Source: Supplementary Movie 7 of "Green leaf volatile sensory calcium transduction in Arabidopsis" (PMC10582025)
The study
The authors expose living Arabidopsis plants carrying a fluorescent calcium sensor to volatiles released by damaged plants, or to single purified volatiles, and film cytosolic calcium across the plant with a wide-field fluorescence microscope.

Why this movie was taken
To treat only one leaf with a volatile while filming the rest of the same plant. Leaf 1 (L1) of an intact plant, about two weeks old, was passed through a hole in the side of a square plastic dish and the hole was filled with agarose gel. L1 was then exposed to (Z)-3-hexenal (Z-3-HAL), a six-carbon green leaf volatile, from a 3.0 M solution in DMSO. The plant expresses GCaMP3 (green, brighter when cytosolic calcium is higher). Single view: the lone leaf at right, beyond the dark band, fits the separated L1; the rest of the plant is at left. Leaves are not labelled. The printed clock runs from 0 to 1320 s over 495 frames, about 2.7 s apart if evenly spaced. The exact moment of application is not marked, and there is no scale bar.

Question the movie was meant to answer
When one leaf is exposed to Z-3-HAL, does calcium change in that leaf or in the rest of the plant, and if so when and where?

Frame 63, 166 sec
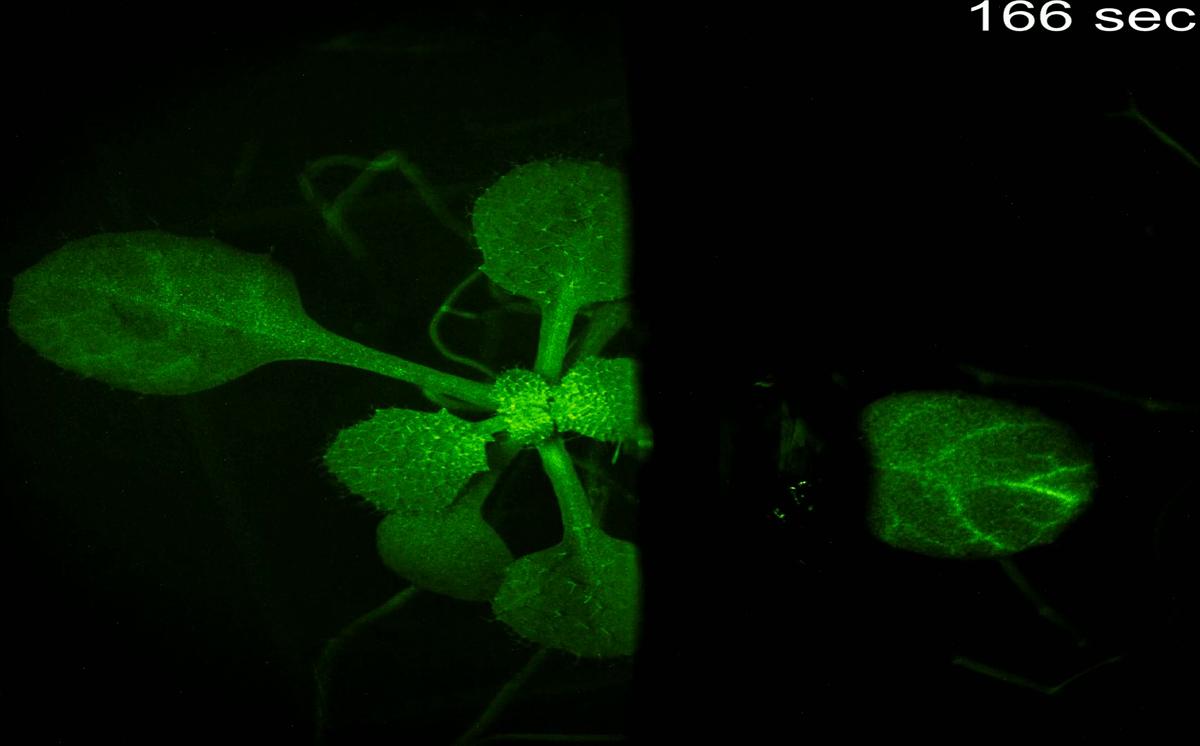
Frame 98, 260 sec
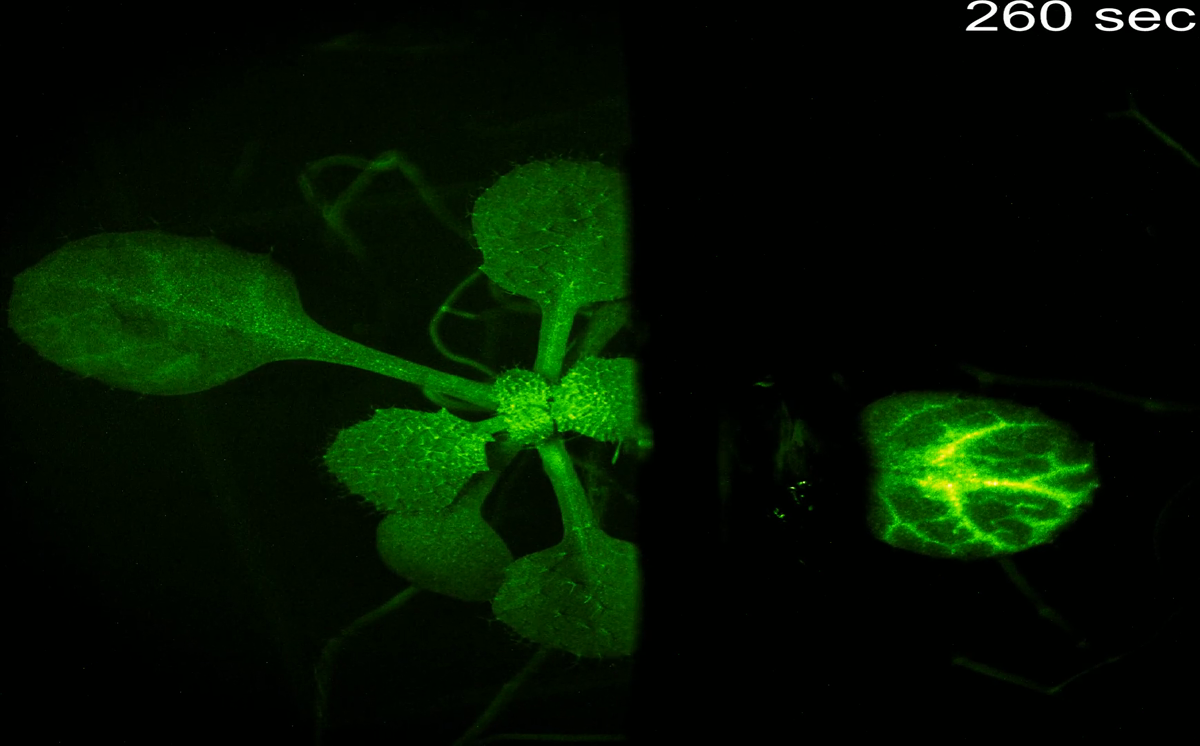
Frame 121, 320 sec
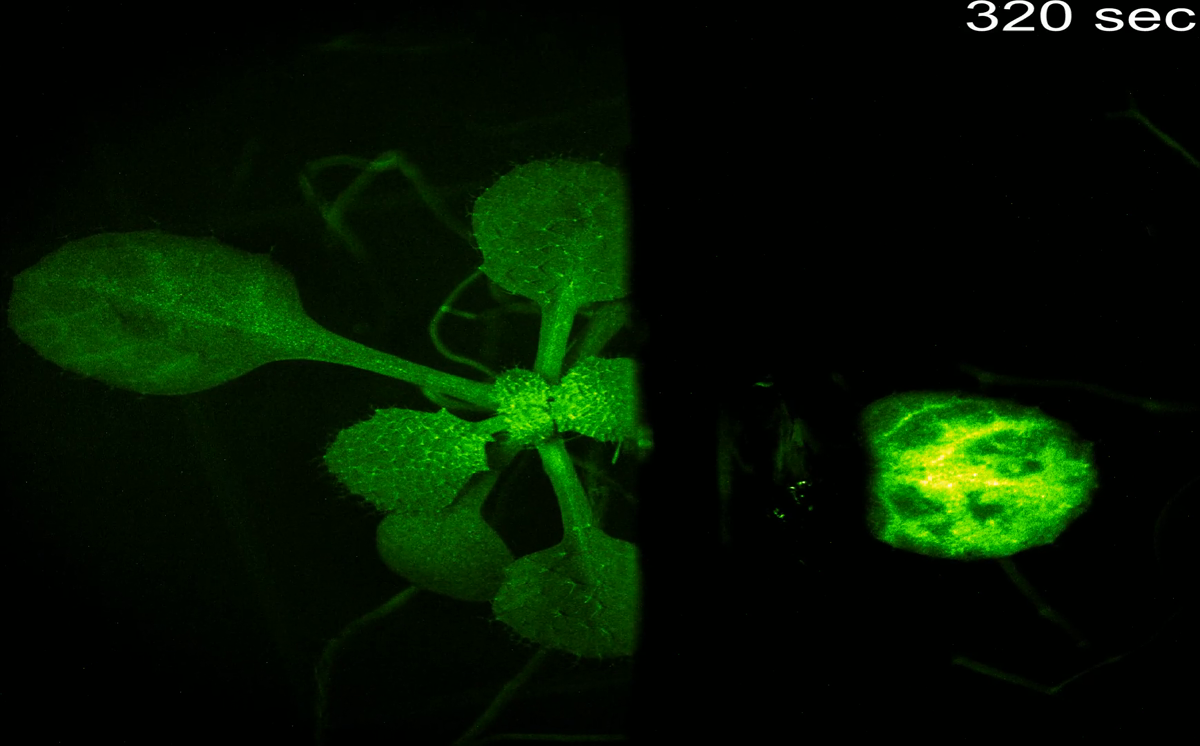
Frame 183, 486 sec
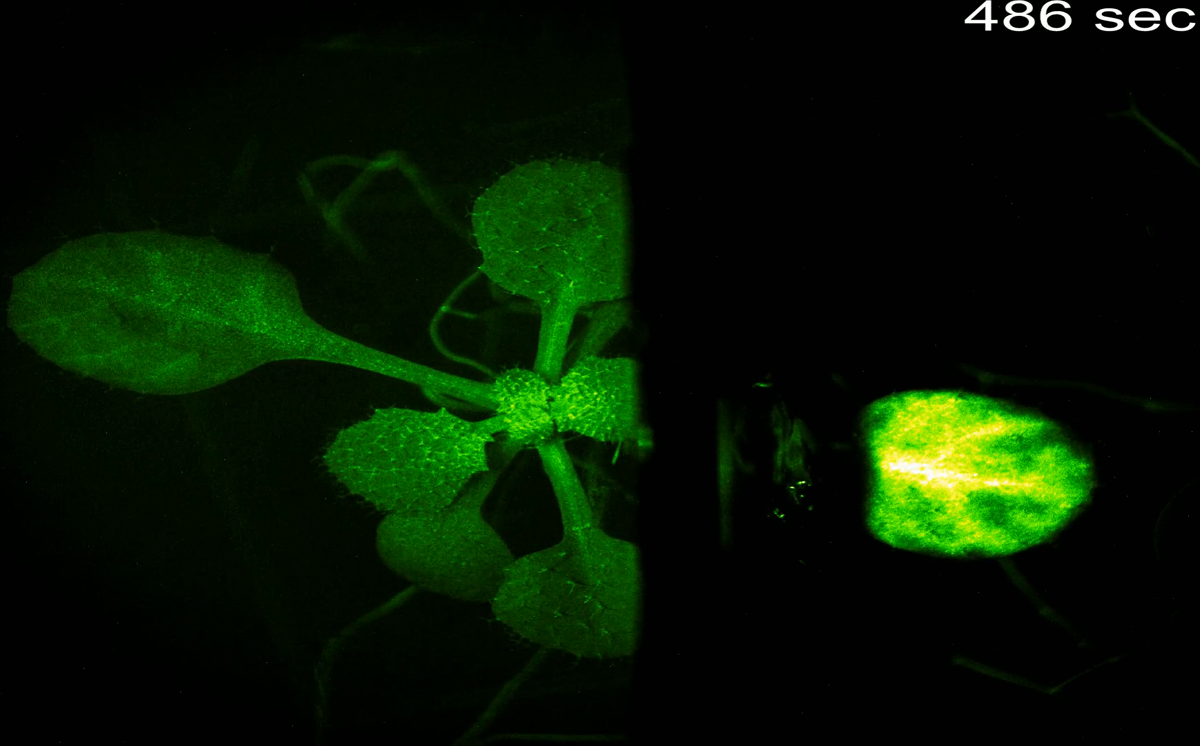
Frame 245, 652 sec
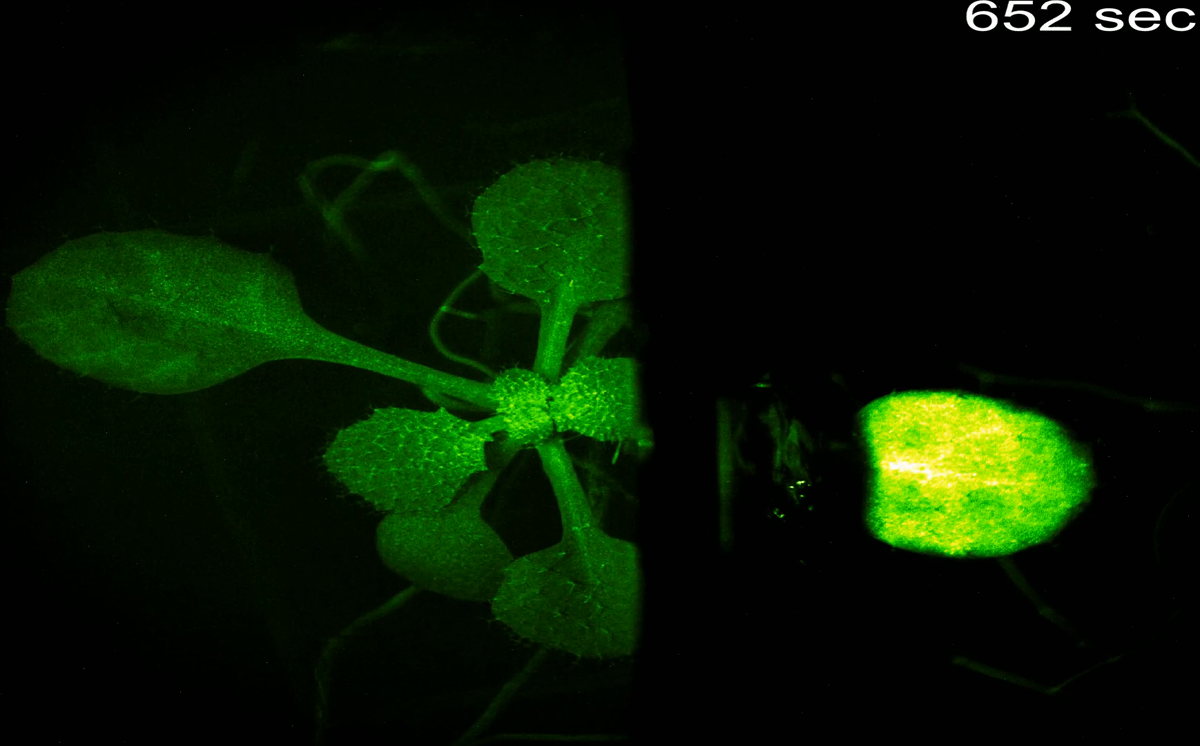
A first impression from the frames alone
Tissue between the veins responds twice, with patchy dips bounded by veins. Distal patches peak at about 340-365 s, lose roughly 40% or more of their rise, then climb past the first peak by about 570 s, while the midrib stays high. The patches lie within vein-bounded areas, so neighbouring regions behave as units. Two phases of influx, different cell layers, or changing dose could explain it. A further guess is that guard-cell calcium closes stomata patch by patch and briefly cuts uptake, although the later larger rise would then need another route.

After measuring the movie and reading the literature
Leaf tissue between veins pulses twice with calcium
In one Arabidopsis leaf exposed to the leaf-damage vapour (Z)-3-hexenal, calcium in about 44% of the blade, mostly between the veins, rises, falls by roughly 40% and rises again; one leaf with the sensor only in mesophyll cells shows the same two steps in about 13% of its area.

Three things needed to explain this finding could not be tested: the vapour dose was not metered, stomata cannot be seen, and no pH control exists for the sensor. What follows is one leaf per movie.

In Movie 7 a single Arabidopsis leaf meets (Z)-3-hexenal. Veins brighten first, then the tissue between them. The first reader saw that tissue fall back and rise again, and it does. In 44.5% of L1's area calcium signal peaks at about 353 s, bottoms at about 436 s after losing about 40% of its rise, and recovers; 88% of those pixels exceed the first peak. Percentages are approximate because the palette is not calibrated, but the green channel alone shows the dip below saturation. A static root neither moves nor dims, and an untreated leaf of the same plant shows almost no dip. Early-bright vein tissue loses 9% and the dimmest quarter 33%, though the relation is moderate and one small midrib-side area also dips.

Patches do not behave as units. Inside the distal lower patch the first peak is spread from 281 to 393 s, earlier at vein-side pixels. It looks like a front moving inward.

The sister movies point to a cell layer. With the sensor in mesophyll only, patches peak near 190 s, dip near 340 s and partly recover, over 13% of the leaf; with it in epidermis only, calcium climbs slowly and no pixel region passes the test (0.0%). The 35S leaves in Z-3-hexenal and E-2-hexenal pass over 14% and 23%. So 3 of 4 informative movies repeat the shape. The pulse and dip are most likely mesophyll (about 80%).

Two features do not carry over. The pulse lasted about 72 s in Movie 7 but 129, 159 and 315 s elsewhere by a looser measure. The larger second peak holds in 88% of two-phase pixels here but 29%, 44% and 21% elsewhere. An added epidermal rise could explain the large second phase in Movie 7, yet another 35S leaf lacks it, so I give this even odds.

Changing dose and patch-wise stomatal closure fit the uneven timing badly but are not excluded.

The paper's figures contain two-step mean curves (Fig. 5a; Fig. 6e) that the text I read does not mention; the mean for this experiment (Fig. 5e) shows only a shoulder. Vein-to-lamina calcium spread is known after wounding (PMC12411437), and two-phase calcium signals are known in roots (PMC10286661, abstract only). What is new is the pixel-level dip and recovery between veins: a new case of a known kind.

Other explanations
1. Early mesophyll pulse plus an independent epidermal rise (the finding's second refuter). FOR: epidermis line climbs late, from about 400 s. AGAINST: mesophyll line dips and recovers alone; epidermis is still climbing at 1100-1200 s while L1 peaks near 800 s; recovery timing follows pulse timing. As sole cause of the second rise 20%; as contributor 50%.
2. Stomata closing patch by patch and cutting uptake. FOR: paper shows early guard-cell calcium and that ABA closure delays the response. AGAINST, indirect: timing runs over 100 s inside one patch, and the later rise is larger. Aperture unseen. 7%.
3. Changing vapour dose. AGAINST, indirect: distal midrib keeps climbing (365 to 440 s) while neighbouring patches fall. Dose unmetered, and the moment of application unmarked. As sole cause 7%.
4. GCaMP3 dimming by cytosolic acidification or aldehyde toxicity. Untested here. 8%.
5. Motion, focus, lamp, display or saturation. AGAINST: static root, untreated leaf, green channel. 2%.

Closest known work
Nearest opened: PMC10582025 (source). Same: these data, onset order of cell types, and mean curves with unremarked two-step shapes. Left as new: the pixel-level dip and recovery, its place between veins and its spread of timing inside a patch.
PMC12411437 (opened by keyword passages): after wounding, calcium spreads from veins through the lamina, reduced in cngc2 and cngc4. Same: vein-to-lamina spread. Differs: wounding; no second-phase passage found.
PMC11801567 (opened by keyword passages): N2O5 gas gives a transient leaf calcium rise and, unlike here, a systemic signal; no two-peak passage found.
PMC10286661 (not opened, abstract opening): biphasic calcium signature to extracellular ATP in Arabidopsis roots.
PMC9586480 (not opened, abstract opening): wound calcium waves by diffusion and bulk flow of amino acids.
From memory, a lead only: two-peak calcium responses to ozone with aequorin.
Eight searches run.

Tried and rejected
- Fixed ~72 s pulse as a general feature: came out against (129, 159, 315 s in Movies 9, 6, 5), and in Movie 7 the pixels were window-selected.
- Patches as units: rejected, timing runs over 100 s inside one patch.
- Second peak larger than the first as a general feature: rejected, 88% in Movie 7 but 29%, 44%, 21% in Movies 5, 6, 9.
- Dip test without ordering gave false dips (noise before onset, midrib, 0.5% of epidermis); replaced by the ordered test.
- A brief drop near 1120 s in all regions of Movie 11 was taken as an imaging event.
- First script failed on a missing module.

